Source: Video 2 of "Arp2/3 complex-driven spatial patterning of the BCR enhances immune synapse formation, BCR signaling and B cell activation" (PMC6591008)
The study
The authors film B cells touching live cells that display antigen on their surface, and test what the actin cytoskeleton and the Arp2/3 complex, which nucleates branched actin, do in the contact and in B cell receptor (BCR) signalling.

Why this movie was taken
It is part of the basic description of the contact, with no inhibitor or siRNA mentioned. A20 D1.3 mouse B-lymphoma cells, whose BCR recognises hen egg lysozyme, express F-Tractin-GFP (green, reports F-actin). They were added to COS-7 cells acting as antigen-presenting cells, which express membrane-bound hen egg lysozyme with a HaloTag, labelled with fluorescent dye (red, reports the antigen). The BCR itself is not labelled. The contact site was imaged live by instant structured illumination microscopy (ISIM). Single merged panel, one image every 6.6 s, printed clock (min:s) from 00:00 to 03:57. No scale bar in the frames.

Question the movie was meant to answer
How are F-actin and antigen arranged where the B cell touches the COS-7 cell, and do their shape, position or amount change over time?

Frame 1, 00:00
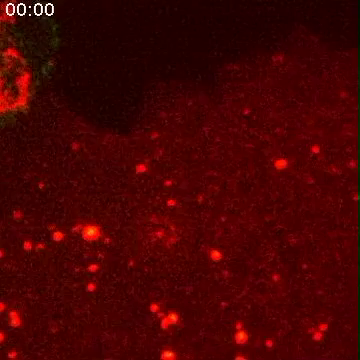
The COS-7 cell here acts as a surrogate antigen-presenting cell, spreading its lysozyme-bearing membrane beneath the B cells. The antigen is anchored in a fluid membrane, so a B cell whose BCR binds it can carry it sideways. From other work, BCR binding triggers signalling that remodels cortical actin: the B cell extends probing protrusions, spreads, and gathers BCR-antigen microclusters toward the centre of the contact, while Arp2/3-nucleated branched actin pushes at the periphery. The movie asks how F-actin and antigen are arranged as such a contact develops.

At this moment most of the COS-7 surface is unengaged. The antigen forms a dim, even sheet up to the cell's irregular margin, as expected for freely distributed membrane protein. The scattered bright, rounded spots have no F-Tractin around them, so they are probably antigen in endosomes or secretory vesicles of the COS-7 cell rather than BCR microclusters. One B cell, only partly in view beside the COS-7 margin, seems to have an established contact: antigen is concentrated there into a thick, broken ring, with weak F-Tractin mostly outside it. Over the rest of the COS-7 cell no F-Tractin stands out, so no second B cell has visibly made contact.

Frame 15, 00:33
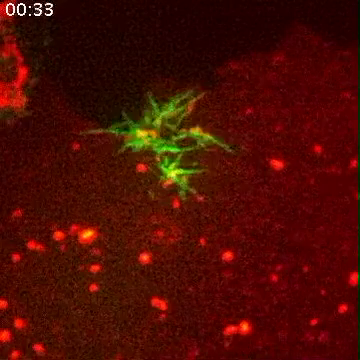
A second B cell has landed near the COS-7 margin and within about half a minute turned a tentative touch into an actin-rich, probing contact. F-Tractin first appears as faint patches at 00:06 and a mottled disc at 00:13, probably the tips and folds of the B cell's cortex meeting the antigen-bearing membrane. By 00:19 F-actin is concentrated in a few foci with short spikes. These lengthen into thin, radiating protrusions by 00:26, then thicken and multiply into a spiky, branched array by 00:33, rather than a smooth lamellipodial disc.

Antigen gathers at the bases of protrusions and along one of them, where the sheet had been nearly even, so BCRs are probably already capturing lysozyme there; some nearby spots are pre-existing vesicles. The likely driver is BCR signalling promoting actin polymerisation, with Arp2/3 a candidate nucleator, though closer apposition could add to the brightening. The earlier contact keeps its antigen ring with little F-Tractin.

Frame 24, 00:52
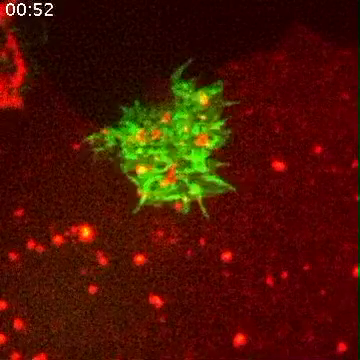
The B cell turns its probing array into a broad adherent contact first by filling in between protrusions and then by pushing outward as well. By 00:39 F-actin webs join the protrusion bases, and about three quarters of the newly covered area lies inside the outline of the 00:33 array. By 00:46 an almost continuous, mottled actin network covers the gaps, its margin still spiky. By 00:52 as much new ground lies beyond the old outline as inside it: the contact is about a third longer across the COS-7 surface, at right angles to the COS-7 margin, but hardly wider along it. The network is coarser by then, with bright bundles and patches, and thin protrusions still project from its edge, so the cell keeps probing as it spreads. Branched actin assembly by Arp2/3 would suit both steps, but membrane between protrusions settling into the focal plane could contribute to the infilling.

Antigen is now concentrated in several discrete clusters scattered through the actin network, some enlarging or brightening by 00:52. They are probably BCR-antigen microclusters gathering lysozyme from the fluid membrane, though at least one is a pre-existing spot the contact has spread over. They have not yet been gathered centrally.

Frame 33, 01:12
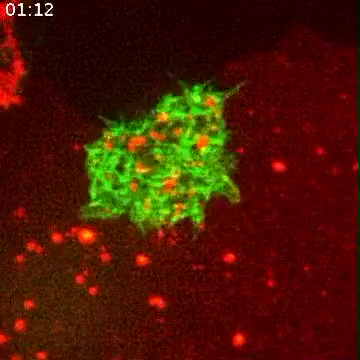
The B cell keeps enlarging its contact, and one flank shows how: protrusions frame new ground and an actin network then fills it. At 00:59 the side protrusion broadens into a fan of bundles. By 01:06 this has become a curved arm partly enclosing an actin-poor bay, and by 01:12 F-actin meshwork occupies the bay. The sequence supports the earlier infilling idea, with Arp2/3-driven branching a plausible engine, though membrane settling into focus could still contribute. Elsewhere the edge away from the COS-7 margin advances modestly, while the long spike over the margin has withdrawn by 00:59. Coarse bundles give way to a finer, more even mesh with small gaps and fewer long spikes.

The larger antigen clusters persist near their earlier positions, one becoming broader, and small new ones appear between them and in the newly covered flank. BCRs are probably still capturing lysozyme as the contact spreads, with gathering so far local rather than central.

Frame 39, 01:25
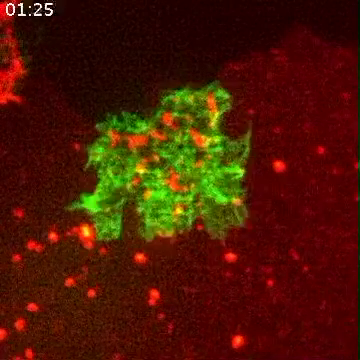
The B cell now spreads directionally, pushing farther across the COS-7 surface on the sides facing away from the COS-7 margin, while the opposite flank pulls in slightly. At 01:19 narrow actin-rich protrusions extend from the advancing edge. By 01:25 they have become three broad, meshwork-filled lobes separated by clefts, and one lobe covers a bay that was still partly open at 01:19. This repeats the frame-then-fill pattern, with Arp2/3 branching a plausible driver. Another edge develops an indentation, and most fine spikes along the COS-7 margin are gone, so local withdrawal accompanies growth. Interior F-actin looks dimmer and finer by 01:25, perhaps through network turnover or redistribution.

Several antigen clusters enlarge or lengthen: neighbours form a nearly continuous row, and one near the margin stretches into a streak pointing inward. BCR-bound lysozyme is probably being pulled and merged by the moving cortex, but the clusters remain dispersed rather than gathered at a single centre.

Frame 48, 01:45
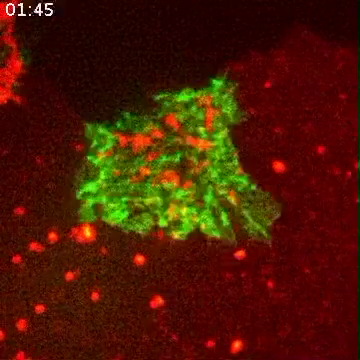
The B cell's spreading slows to a stop: the contact gains only about a tenth more area and is no longer growing by 01:45, while protrusions are swapped within seconds and F-actin thins in the interior. By 01:32 one of the three lobes narrows, while the lobe farthest across the COS-7 surface spreads into a thin, actin-poor sheet edged by spikes. By 01:39 a rounded fan replaces the long side spike, then mostly withdraws by 01:45, as actin meshwork closes the cleft beside the shrunken lobe. These sheets are probably branched-actin bursts; whether adhesion or BCR engagement decides how long they last is not reported here.

By 01:45 F-actin is coarser and brighter toward much of the periphery, and the interior between antigen clusters shows dark gaps crossed by short bundles. The interior, clearly brighter than the rim at 01:25, is now slightly dimmer than it, so F-actin has begun to clear from the centre, though patchily. The central antigen cluster broadens, and some outer clusters shift slightly inward. Retrograde actin flow or contractility could be moving them, but the antigen remains in several separate clusters.

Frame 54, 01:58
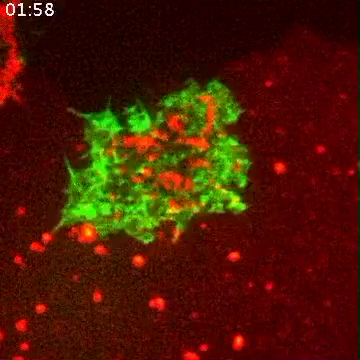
The B cell abandons its outermost territory on the COS-7 cell and redirects actin assembly to the flank facing the first B cell, so its reach shifts without clear net spreading. The thin, actin-poor sheet withdraws completely by 01:52; it may have lacked enough adhesion or BCR engagement to hold it, but neither is labelled. On the opposite flank, F-actin condenses into bright foci tipped with spikes. These lengthen by 01:58, while a narrow finger near the COS-7 margin fills into a small rounded lobe. Local actin polymerisation, probably with Arp2/3 branching, fits this, though edge contraction could also concentrate F-actin.

Antigen gathering continues despite the shifting edge. The central cluster broadens and joins its neighbour, two elongated clusters nearly meet at a corner, and diffuse antigen below the centre resolves into a compact row. F-actin remains sparse around many of these clusters and brighter toward the periphery, the interior now averaging roughly two thirds of the rim's brightness. Inward actin flow or contractility probably merges the BCR-bound lysozyme, but it still forms several clusters.

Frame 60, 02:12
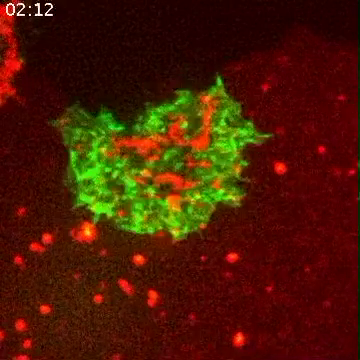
The B cell converts its spiky flank facing the first B cell into filled contact, then starts probing elsewhere, so its edge keeps turning over with little net spreading. By 02:05 F-actin meshwork occupies the bay between protrusions there, and the bright foci give way to a more even network. This makes the foci look more like sites of new actin assembly than simple edge contraction, with Arp2/3 a plausible nucleator. By 02:12 a thin, actin-poor sheet extends from that flank's corner nearest the COS-7 margin, while the opposite corner of the flank and the small rounded lobe withdraw. Across the contact, a smooth lobe sprouts pointed protrusions.

Antigen clusters link up rather than round up. The two elongated clusters join at their corner by 02:05, and by 02:12 a neighbouring row and round cluster nearly connect to them. The central cluster narrows into an arc. Cortical actin flow probably pulls BCR-bound lysozyme together, but no single central cluster has formed.

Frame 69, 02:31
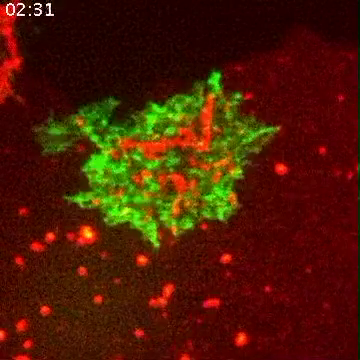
The B cell reshapes its contact without changing its size, withdrawing the flank filled at 02:05 while throwing out separate arms. By 02:18 that flank starts to withdraw and its corner sheet extends toward the first B cell. By 02:31 this sheet is a thin, actin-poor arm beyond a deep bay. The small antigen spot exposed in the bay was there before the B cell landed, so it is probably a COS-7 vesicle, but a new antigen cluster brightens on the arm itself by 02:25, so BCRs there have probably captured lysozyme. On the far side, a spike lengthens and actin fills in beside it, again frame-then-fill, while the lobe opposite the COS-7 margin retracts and then sends out a thick protrusion.

Antigen consolidates toward the interior. The row, round cluster and elongated clusters fuse by 02:18 into one continuous angular band that holds its shape, and the central arc shortens into a compact hook. By 02:31 about half of the gathered antigen lies in the innermost fifth of the contact. Contraction or inward actin flow probably drives this merging of BCR-bound lysozyme. F-actin mesh still runs between the band and the hook; interior F-actin recovered slightly by 02:18 and dims again by 02:31, so central clearing is only partial.

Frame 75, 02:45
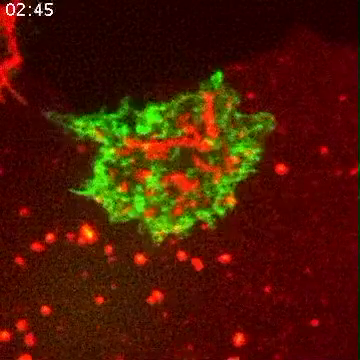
The B cell reels in the arm it sent toward the first B cell and brings captured antigen with it. The arm persists at 02:38, but by 02:45 it has shrunk to a tapered spike. The antigen cluster on the arm moves to its base and reaches the edge of the main contact, covering about an eighth of the contact's width in 13 s. In other work, B cells retract such protrusions and so drive BCR microclusters inward [PMC8318000]; retrograde actin flow or contraction is the likely force here. F-actin also arches over the cleft at the arm's base and begins to fill it. Across the contact, the long spike becomes a blunt lobe and meshwork fills the ground beside it, plausibly through Arp2/3 branching.

The interior keeps losing F-actin while the rim stays as bright, so bleaching is an unlikely cause: between the antigen band and central clump, F-actin thins into a dark gap by 02:45. The clump grows denser, and nearby fragments form a streak slanting toward the band's corner, while the band keeps its angular shape. Outside the contact, rounded antigen spots shift and appear within seconds, supporting their identity as mobile COS-7 vesicles.

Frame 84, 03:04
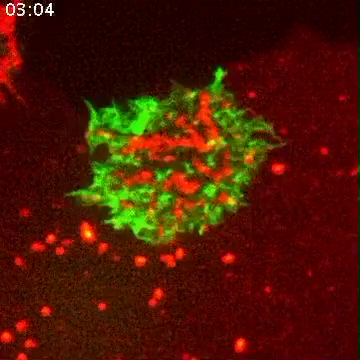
The B cell keeps its contact about the same size while rebuilding its edge. The spike toward the first B cell is pulled back into a blunt, actin-rich end by 02:51, and the antigen cluster it carried settles just inside that flank. By 03:04 the flank has regrown fine spikes, and F-actin partly encloses a small dark bay. On the edge opposite the COS-7 margin, a thin hooked protrusion at 02:51 becomes an actin-poor crescent by 02:58, and by 03:04 bright meshwork lies behind and along this edge. Frame-then-fill therefore still operates late in the contact, plausibly through Arp2/3 branching, though edge retraction may also concentrate F-actin.

Antigen gathers into fewer, longer structures: the band's arm parallel to the COS-7 margin thickens, a small antigen-poor hole appears at its corner by 03:04, small clusters beside the central clump join into a row, and the slanting streak links with neighbouring fragments. Cortical flow or contraction probably merges BCR-bound lysozyme locally. The gap between band and clump narrows and regains small F-actin foci, yet the interior as a whole stays little more than half as bright as the rim. Central clearing is thus sustained, with actin still assembling locally among the antigen clusters.

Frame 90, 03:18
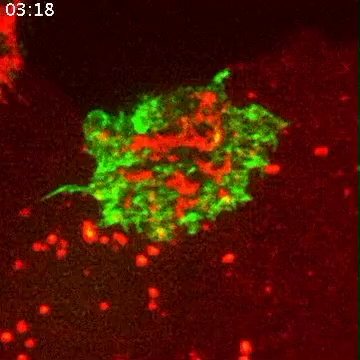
The B cell holds its overall contact while reworking opposite edges, again closing open ground with actin meshwork. On the flank facing the first B cell, F-actin fills the small dark bay by 03:11 and nearby spikes withdraw; by 03:18 the corner near the COS-7 margin has rounded into a curled fold. Lower on that flank, a spike's tip advances steadily into a long, curved filament while its broad base narrows. Tip advance argues against a simple retraction fibre, so this is probably a bundled-actin, filopodium-like probe. On the flank facing away from the first B cell, the thin protrusions present at 03:04 border a dim sheet by 03:11, which has become a meshwork-filled lobe by 03:18, consistent with Arp2/3 branching.

Antigen keeps linking up. The hole at the band's corner widens, turning the corner into a loop, the central clump joins the row beneath it, and the slanting streak sharpens into a V. BCR-bound lysozyme is probably being drawn together by flow or contraction, but into a connected network rather than one central cluster. Small F-actin foci persist between band and clump.

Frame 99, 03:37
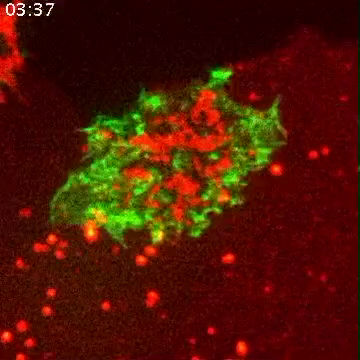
The B cell turns its long filament on the flank facing the first B cell into a broad sheet. A leaf-shaped F-actin web flanks the filament by 03:24 and widens into a fan by 03:31. By 03:37 the fan has a curved actin rim around a dimmer interior and reaches the nearby COS-7 vesicles. Branched assembly by Arp2/3 could drive this filling, but such speed also fits a folded sheet flattening into focus, so the filament may have been a sheet's edge rather than a filopodium. The sheet has no clear antigen clusters yet, and earlier thin sheets often withdrew. Elsewhere, the curled corner gives way to spikes, and the far-side lobe is now edged by thin spikes.

The antigen network remodels without centralising: the band's loop tightens, antigen fills in beside it, and the V condenses into a slanting clump. Small F-actin patches remain among these clusters, so cortical actin could still be reshaping BCR-bound lysozyme locally.

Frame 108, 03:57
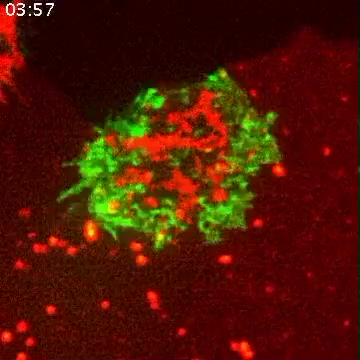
The B cell gives up the broad sheet toward the first B cell and ends with F-actin mostly around the periphery and antigen mostly inside. The sheet's outer rim has largely gone by 03:44, and by 03:51 the flank is a rounded, actin-rich edge with short spikes, two of which are longer fingers by 03:57. The sheet formed no clear antigen clusters before it withdrew, but the lobe on the opposite flank also holds little gathered antigen and has persisted since 03:18, so a lack of antigen alone does not explain the withdrawal. Opposite the COS-7 margin, an F-actin strip at 03:44 becomes a meshwork-filled lobe, plausibly through Arp2/3 branching.

The antigen band's tight loop opens by 03:44 into a larger, nearly closed loop around an antigen-poor hole with faint F-actin. The slanting clump separates into rounder pieces at 03:44 but relinks by 03:51 into a beaded column, so its links break and reform within seconds, probably as actin flow or contraction pulls on BCR-bound lysozyme. F-actin between band and clump is sparser than before and the interior is little more than half as bright as the rim. After nearly four minutes the antigen remains a connected, shifting network rather than one central cluster.

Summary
A BCR that binds membrane-tethered lysozyme can trigger actin remodelling, and the cortex can in turn move BCR-bound antigen through the fluid COS-7 membrane. At 00:00 the antigen is a nearly even sheet with scattered vesicle-like spots. The B cell touches down by 00:06 and builds radiating, actin-rich protrusions by 00:26–00:33. It fills the spaces between them with F-actin meshwork and pushes outward by 00:52, while antigen collects in separate clusters. The contact enlarges until about 01:45, ever more slowly, then holds its size while its edge keeps probing, filling and withdrawing within seconds. Antigen clusters link from 02:05 and fuse into an angular band by 02:18, with a compact clump nearby. Interior F-actin, at first brighter than the rim, falls below it by 01:45, recovers partly around 02:05–02:25, and from 02:45 stays at little more than half the rim's brightness. By 03:57 F-actin lies mostly at the periphery around a connected antigen network. Arp2/3 branching and inward actin flow or contraction are plausible drivers, but neither was tested here. Other work on B cells touching antigen-presenting cells finds that Arp2/3-dependent retrograde flow is needed for inward microcluster movement [PMC8076898].

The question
The movie answers this clearly for arrangement and shape, and partly for amount. F-actin first forms protrusions (00:26–00:33), then a mesh across the contact (01:12), and finally a mostly peripheral, constantly remodelled network with sparse interior patches (02:45–03:57). Antigen changes from scattered clusters (01:12) to linked bands (02:12, 03:04) and a looped network (03:57), mostly inside the actin-rich periphery. The area of gathered antigen grows nearly fivefold from 00:52 to 03:57 while the surrounding sheet keeps its brightness, and about half of it lies in the innermost fifth of the contact from 02:31. It never forms one central cluster. Total amounts were not measured, and focus could affect brightness. In companion movies from the study, one contact still has separate clusters at 4 min that mostly merge by about 11–12 min, so this network is probably an intermediate. One contact cannot show whether the pattern is typical, or whether F-actin moves the antigen.

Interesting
1. An arm reaching toward the first B cell acquired an antigen cluster by 02:25, then retracted and carried it into the contact by 02:51. Protrusions may act as collectors rather than persisting wherever they find antigen. I am fairly sure of the movement, less so of the force behind it. Lack of antigen does not predict withdrawal either: this antigen-bearing arm withdrew, while an antigen-poor lobe on the opposite flank lasted from 03:18 to the end. Test: track labelled BCR and antigen on many protrusions, with and without Arp2/3 or myosin II inhibition.

2. The antigen band's corner developed a hole by 03:04 and a large loop by 03:44, while a neighbouring clump split at 03:44 and relinked by 03:51. Merged antigen may remain a deformable network under local pulling. I am fairly sure of the shape changes, less so of the cause. Test: label BCR and myosin II, measure actin flow, and inhibit Arp2/3 or myosin II acutely.

3. The first B cell keeps concentrated antigen with little F-Tractin throughout. A mature contact may need less F-actin to retain antigen. Confidence is low: this cell may express little reporter and is only partly in view. Test: stain with phalloidin at known contact ages, and depolymerise actin after gathering.

